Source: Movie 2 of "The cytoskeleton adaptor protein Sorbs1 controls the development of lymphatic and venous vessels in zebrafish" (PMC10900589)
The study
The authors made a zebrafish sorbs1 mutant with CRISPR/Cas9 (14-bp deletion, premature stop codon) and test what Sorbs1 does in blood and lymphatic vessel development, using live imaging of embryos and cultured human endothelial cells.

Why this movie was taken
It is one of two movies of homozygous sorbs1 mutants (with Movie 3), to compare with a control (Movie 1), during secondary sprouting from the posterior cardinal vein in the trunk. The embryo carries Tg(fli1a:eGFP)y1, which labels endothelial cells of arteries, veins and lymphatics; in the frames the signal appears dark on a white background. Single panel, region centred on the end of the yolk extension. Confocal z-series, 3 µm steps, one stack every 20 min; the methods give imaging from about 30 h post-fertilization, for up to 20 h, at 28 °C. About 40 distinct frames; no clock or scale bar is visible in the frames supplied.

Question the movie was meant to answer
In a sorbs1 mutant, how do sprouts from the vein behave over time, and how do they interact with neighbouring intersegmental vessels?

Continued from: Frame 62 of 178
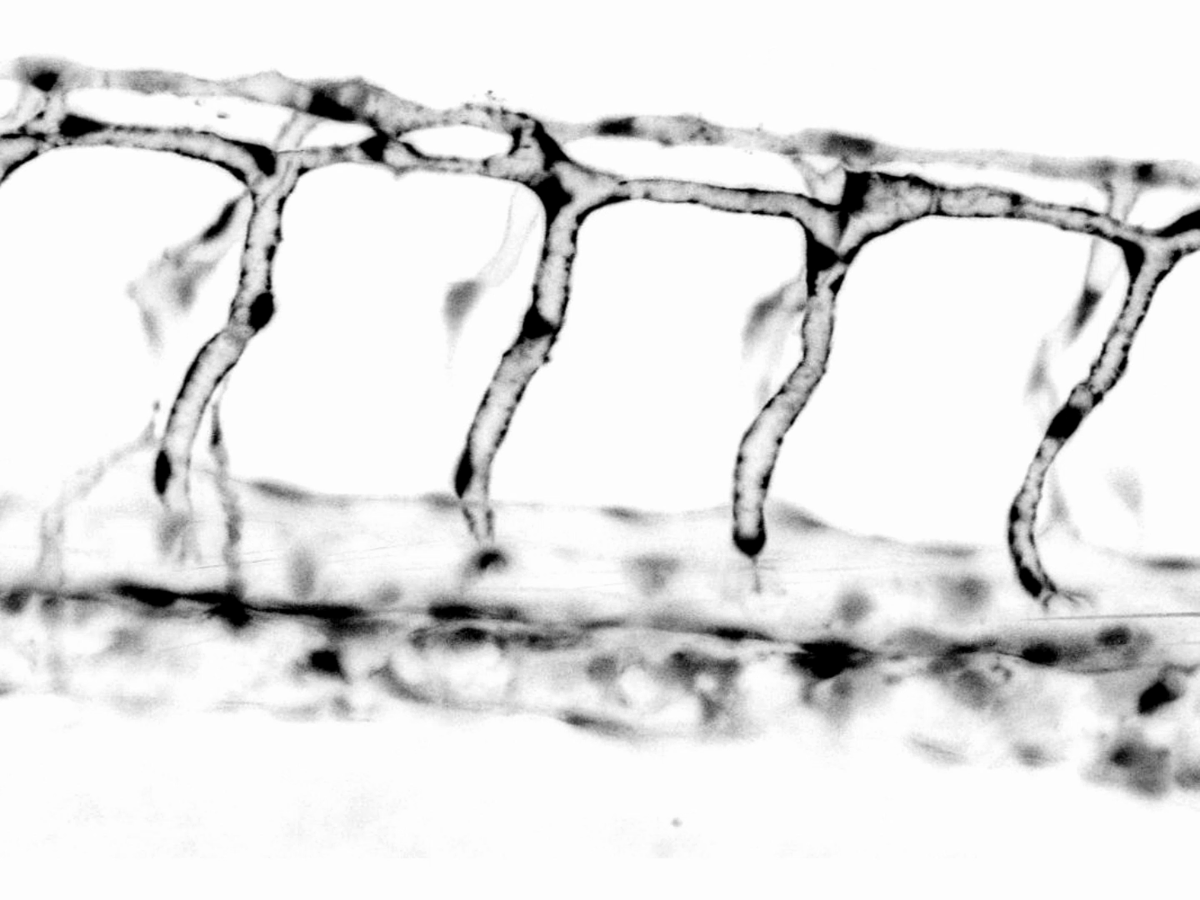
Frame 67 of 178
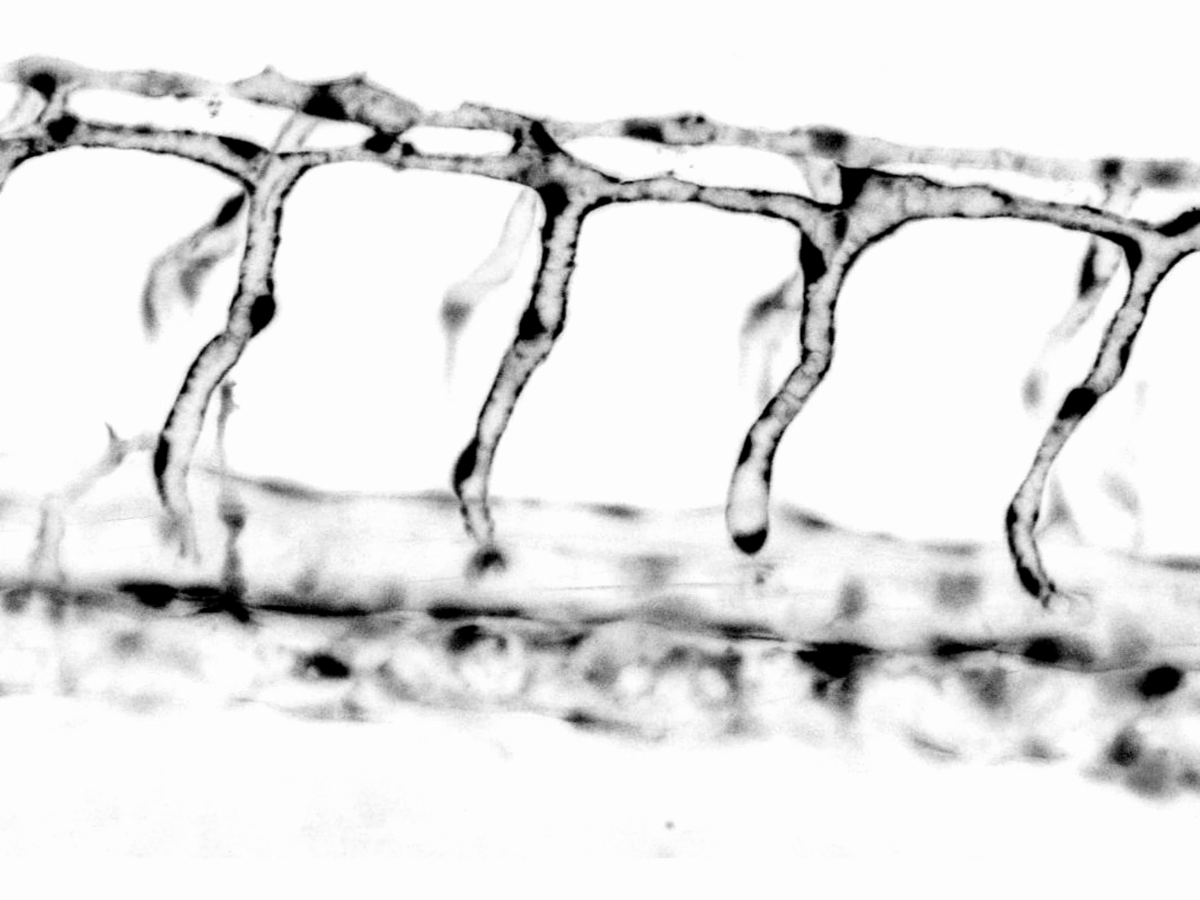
The first venous sprout is probably moving cell mass up from the vein. Its stalk has thickened over the aorta, where a small dense swelling has appeared, and its tip has climbed slightly and spread into a small branched head that still lies close to the first ISV. The swelling could be cytoplasm or a nucleus advancing behind the tip. Ahead of the ISV, the second process has drawn its upright spike back into a branched head, but one side arm now runs along the aortic roof and appears to touch the artery's lower wall. The sprout has thus swapped one approach for another and may have made its first contact, although depth overlap could look the same. Neither process shows a shared lumen with the ISV, which keeps its aortic base.

The third ISV's blind end has ballooned again above its compact cap, and the strands beneath have gone, leaving a speck. Such rapid loss fits retracting filopodia better than a persistent root, though a very thin link could be missed. In the fourth ISV, the upper cell body moved slightly dorsally and the lumen beneath it narrowed.

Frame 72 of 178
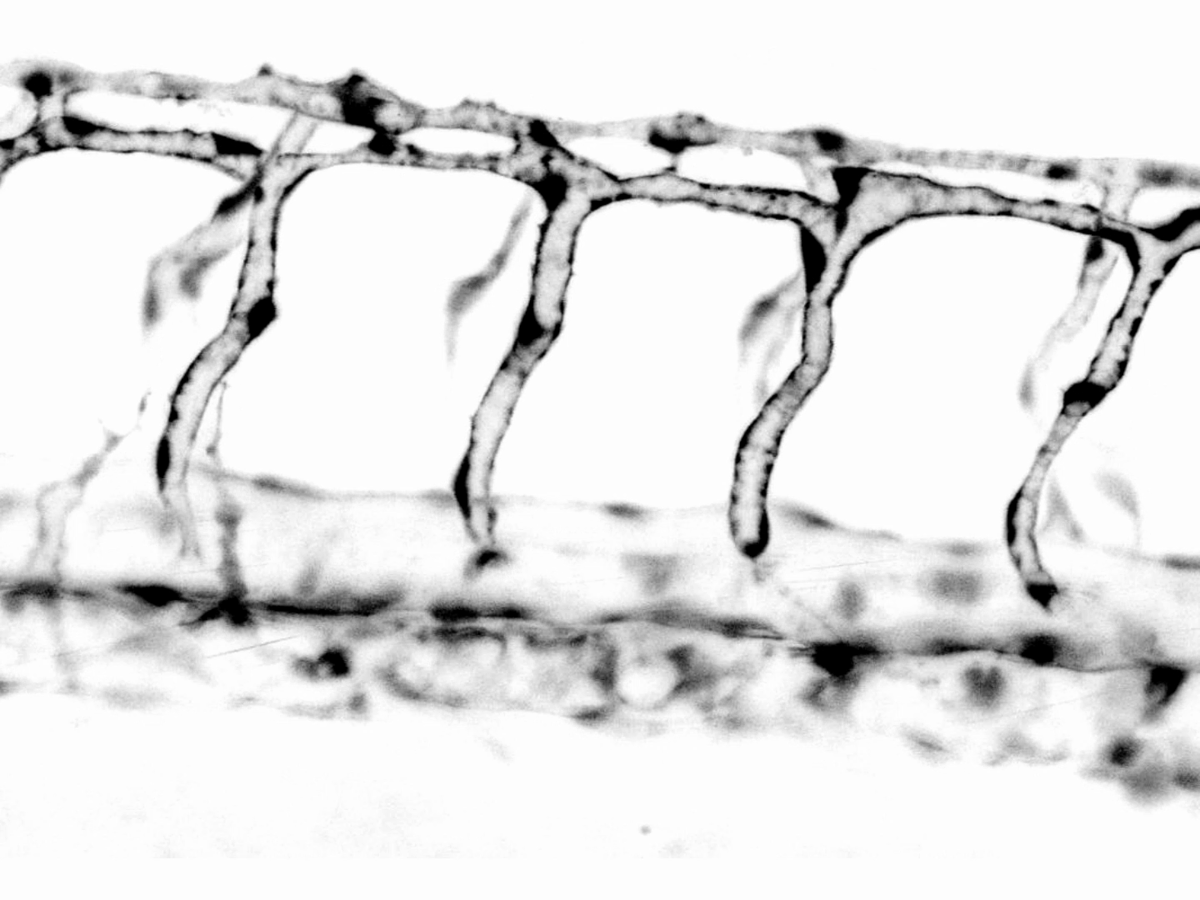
The second venous process has let go of the first ISV and is reaching for it again. Its side arm has gone, and its branched head has drawn out into a longer, raised tip with a fine spike close beside the artery's wall, while its trunk over the aorta has become more distinct. On the other side, the first sprout's branched head has slimmed to a thin fork against or near the ISV, while the swelling below has lengthened over the aorta, probably as cell mass moves up the stalk. Both are still exploring, with no shared lumen.

The third ISV's blind end has narrowed as its cap shrank, and a faint strand now runs from the cap across the aorta toward the artery–vein boundary. This reopens the possibility of a residual root or tether, though a filopodium or a strand from a venous cell would look alike. The fourth ISV's base has condensed into a compact plug, with only faint branches left beside it. The second ISV's upper lumen has widened, while the opposite-side vessel beside it has collapsed to a thin cord, so lumens still fluctuate locally.

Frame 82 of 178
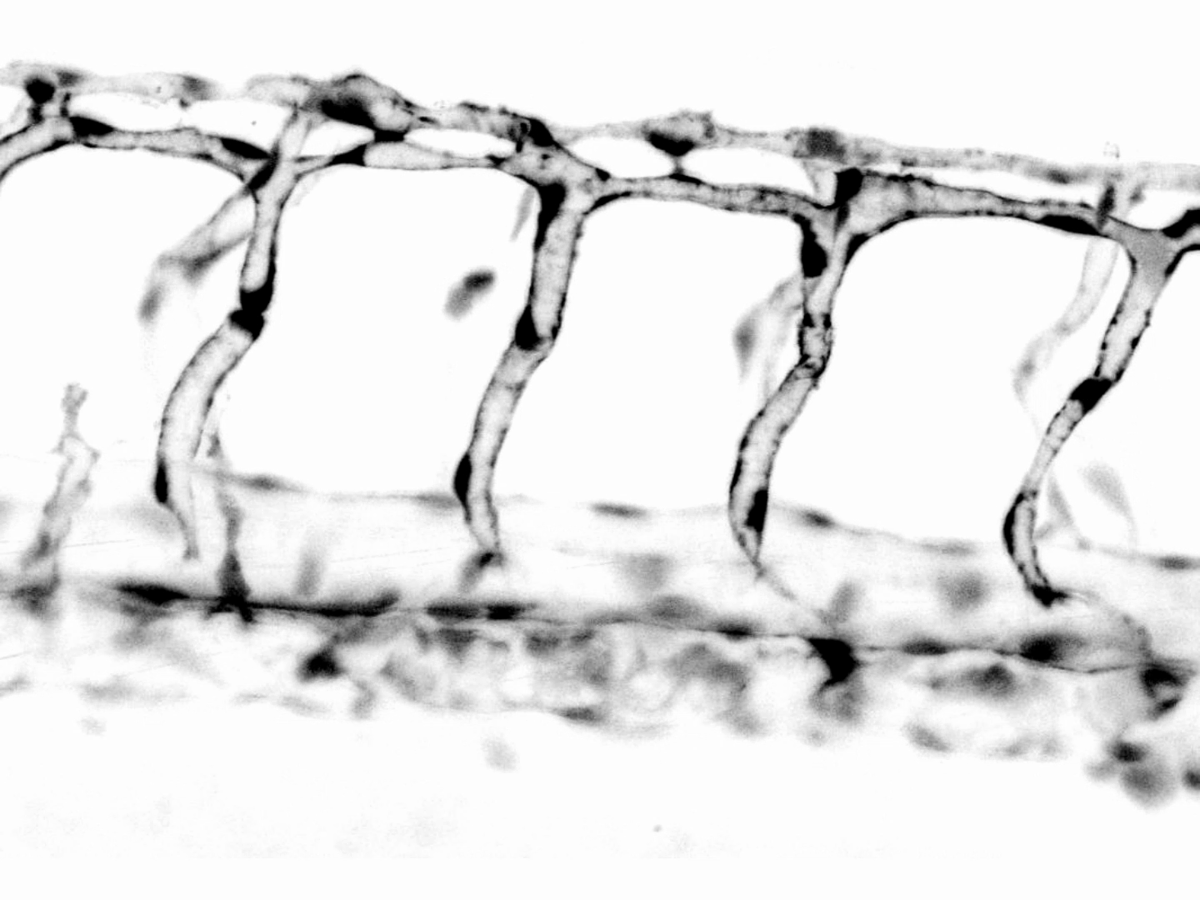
An endothelial cell in the first ISV is probably dividing within the vessel wall. Its single dense body, still elongated one step earlier, is now two compact bodies facing each other across a narrow waist, and the lumen narrows there. Local lumen collapse between two neighbouring cells could look similar. The opposite-side cell ahead of the second ISV lost its visible thin processes and became a compact, two-lobed body, which also suggests division, although retraction is possible. Proliferation therefore probably continues in this mutant.

The third ISV's cap has slid up and flattened along the wall. Its end now tapers into a thread that crosses the aorta to a dense cell at the artery–vein boundary. This weakens my retracting-filopodia reading and favours a lasting tether, either a residual root or a venous link; no lumen is visible in it. A fainter strand now leaves the fourth ISV's base.

Ahead of the first ISV, the second process shortened, then regrew as a sturdier upright column, away from that artery. The first sprout still lies close beside its wall.

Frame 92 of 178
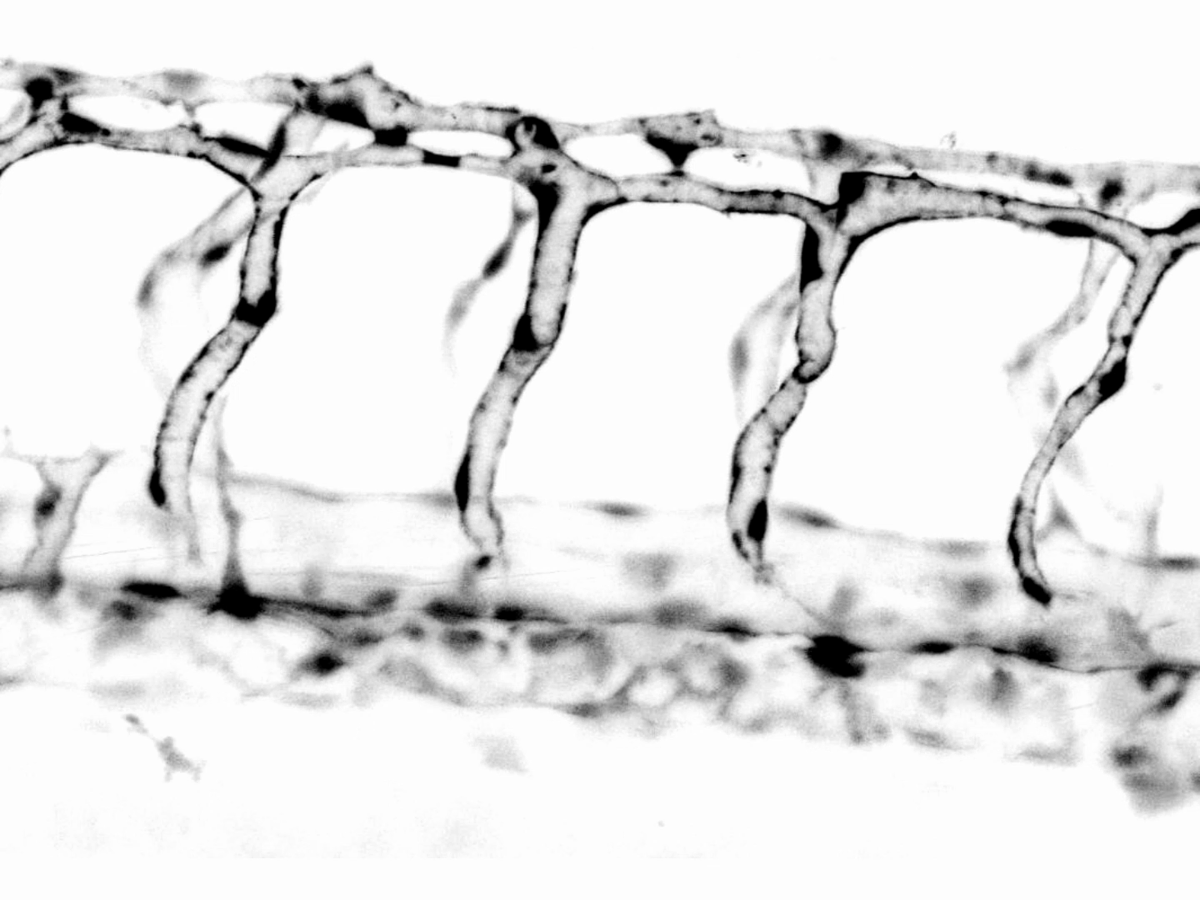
Both venous sprouts are still testing their surroundings, and neither has evidently joined the first ISV. Ahead of that artery, the second sprout lost its upright tip early and spread side arms along the aortic roof, one toward the ISV. It kept this broad head with a dense body inside, possibly a nucleus, above a stalk whose two walls enclose a paler space. The first sprout extended a finer spike higher beside the ISV while its stalk slimmed and its venous base became denser, so cell mass does not seem to be moving steadily upward as I suggested.

In the first ISV, the paired bodies packed into one block and then drew apart into two lobes on opposite walls, joined by a thin bridge across the lumen. On the opposite side, the compact two-lobed cell has spread again as two separate bodies, one above the other. Two bodies where there was one support division at both sites, most firmly on the opposite side, so endothelial cells probably still proliferate in this mutant.

The third ISV's thread persists faintly, still without a lumen, while its mid-vessel lumen bulges above a pinch. The fourth's upper lumen narrowed and its basal strand is no longer distinct, which makes a lasting connection there less likely.

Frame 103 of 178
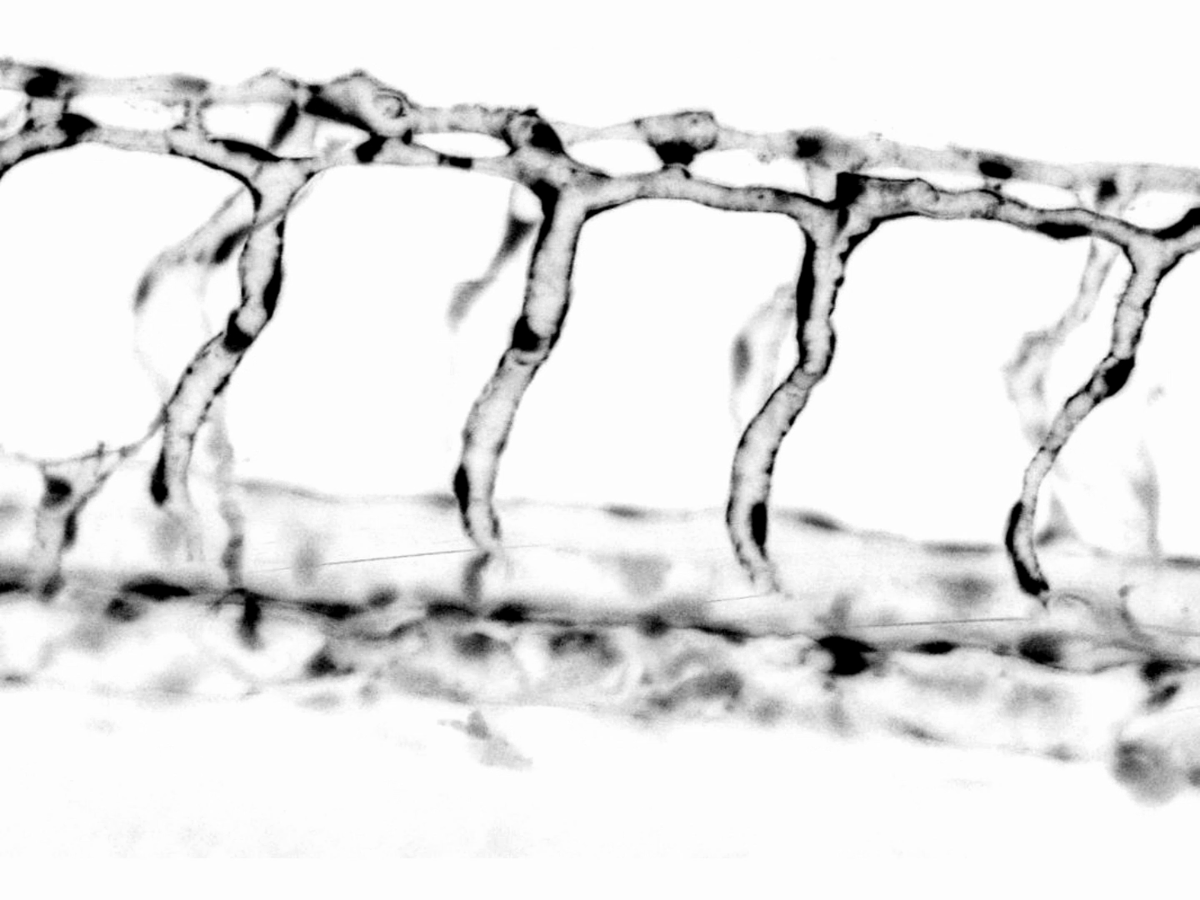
The second venous sprout has now made its most substantial contact with the first ISV. Its arm toward the artery first stretched as a fine filament close to the wall, then became a thicker cord ending on the lower ISV, while two dense bodies, perhaps two nuclei, now occupy its head and trunk. Filopodia still point away from the ISV, so the tip is probably exploring while one branch stabilises. Without functional Sorbs1, a sprout can thus build a robust-looking link, but no shared lumen shows fusion, and earlier contacts here were lost. On the ISV's other side, the first sprout's stalk faded, then became broader and lumpier as its dense venous base stretched ventrally.

The third ISV's base has opened. Its walls, which had converged to a single point, now stand apart around a pale gap over the aorta, much like the bases of the first two ISVs. The vessel is therefore probably no longer blind and may again open into the aorta, although flow is not visible. The thread below it is reduced to a short stub, which weakens my lasting-tether reading.

The first ISV's two lobes have separated into distinct bodies on opposite walls, as daughters of a division would. Below the second ISV, the basal cell lengthened toward the artery–vein boundary, either an aortic root cell or a new venous contact.

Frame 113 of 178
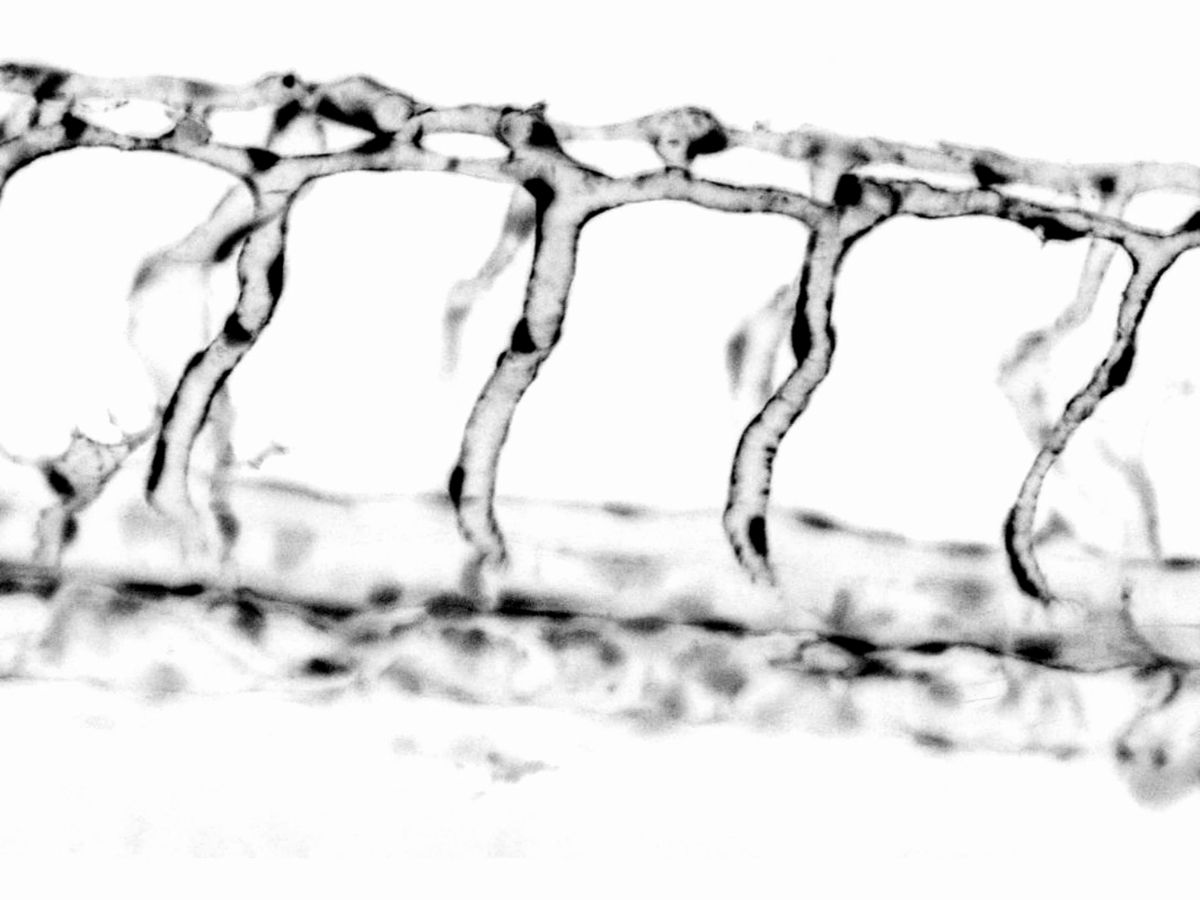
The second venous sprout is keeping and probably reinforcing its link with the first ISV, the longest-held contact so far. Its cord has broadened into a web-like head that still tapers onto the lower artery, while short filopodia now rise from its dorsal edge. The tip is thus still exploring as one side stays anchored, which weakens the idea that the mutant sprout cannot hold on. The web's paler interior could be thin, spread cytoplasm or an early lumen; no channel into the ISV is visible, and the artery keeps its open aortic base.

On the other side, a dense body in the first sprout's stalk became compact and moved slightly dorsally, then paused, possibly a nucleus advancing behind the tip lying against the ISV. A branched filament now extends away from the ISV just above the aorta, probably this sprout's filopodium, though its attachment is faint.

The opposite-side vessel ahead of the second ISV has lengthened ventrally. The third ISV's end changed little, and its thread has not returned.

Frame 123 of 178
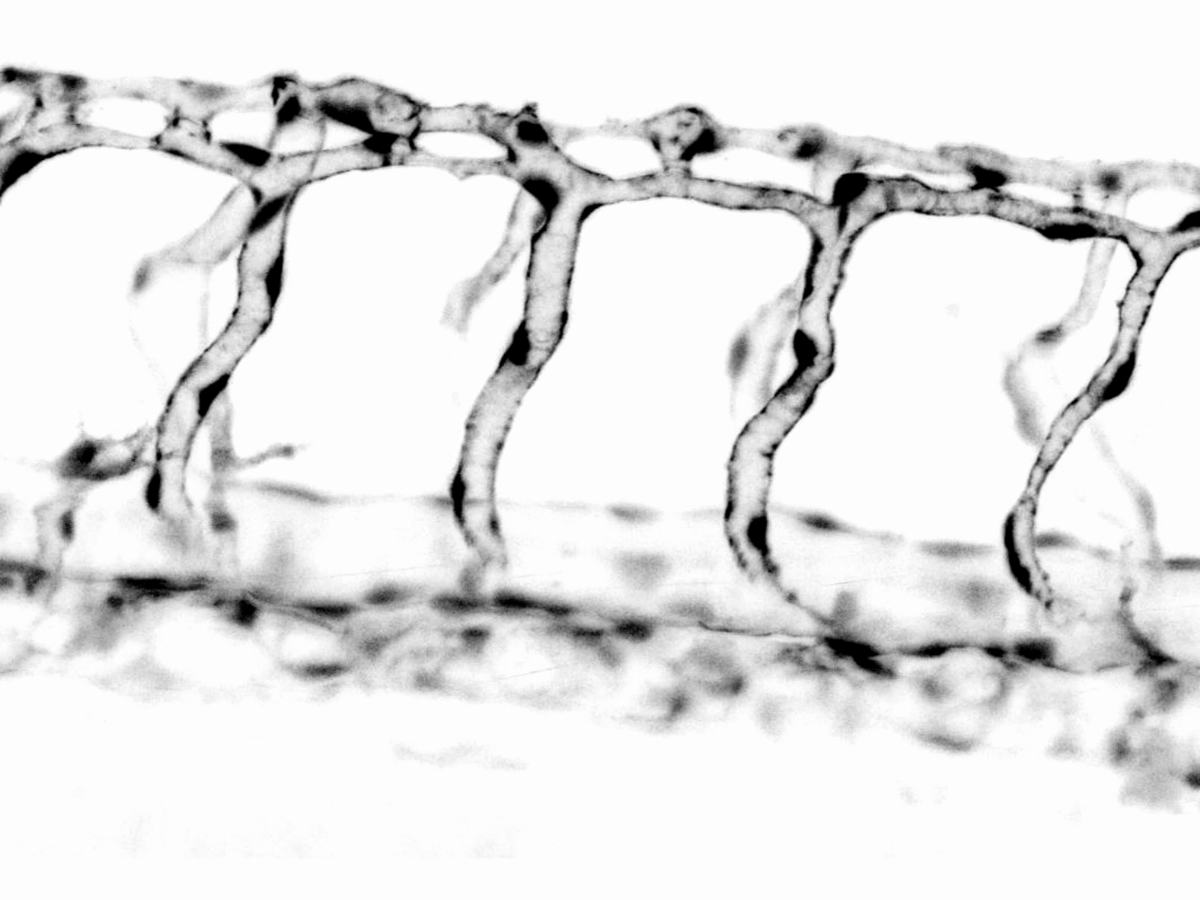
The second venous sprout is probably shifting from exploration toward connecting with the first ISV. It withdrew its dorsal filopodia and condensed its web into a compact head. The slender upper arm then gave way to a thicker, blunt contact lower on the artery. One dense body, possibly a nucleus, now lies inside this head while a second remains in the stalk, so the sprout probably contains at least two cells. The pale interior of the head is rimmed by dark walls, consistent with an early lumen or thin, spread cytoplasm. A fine line crosses the ISV at the contact, perhaps a new junction or an overlying filopodium; no open channel is visible.

Across the ISV, the side filament has thickened and clearly joins the first sprout's stalk, confirming that this sprout is branching away from the artery. Within the ISV, a dense cell body slid ventrally, nearly plugging the lumen before flattening against the wall.

The third ISV's basal thread has returned, running from one wall of the open base to the same dense cell at the artery–vein boundary. Because the base is open beside it, the thread looks more like a separate venous process reaching the ISV than a remnant of the aortic root, though flow through it remains unproven.

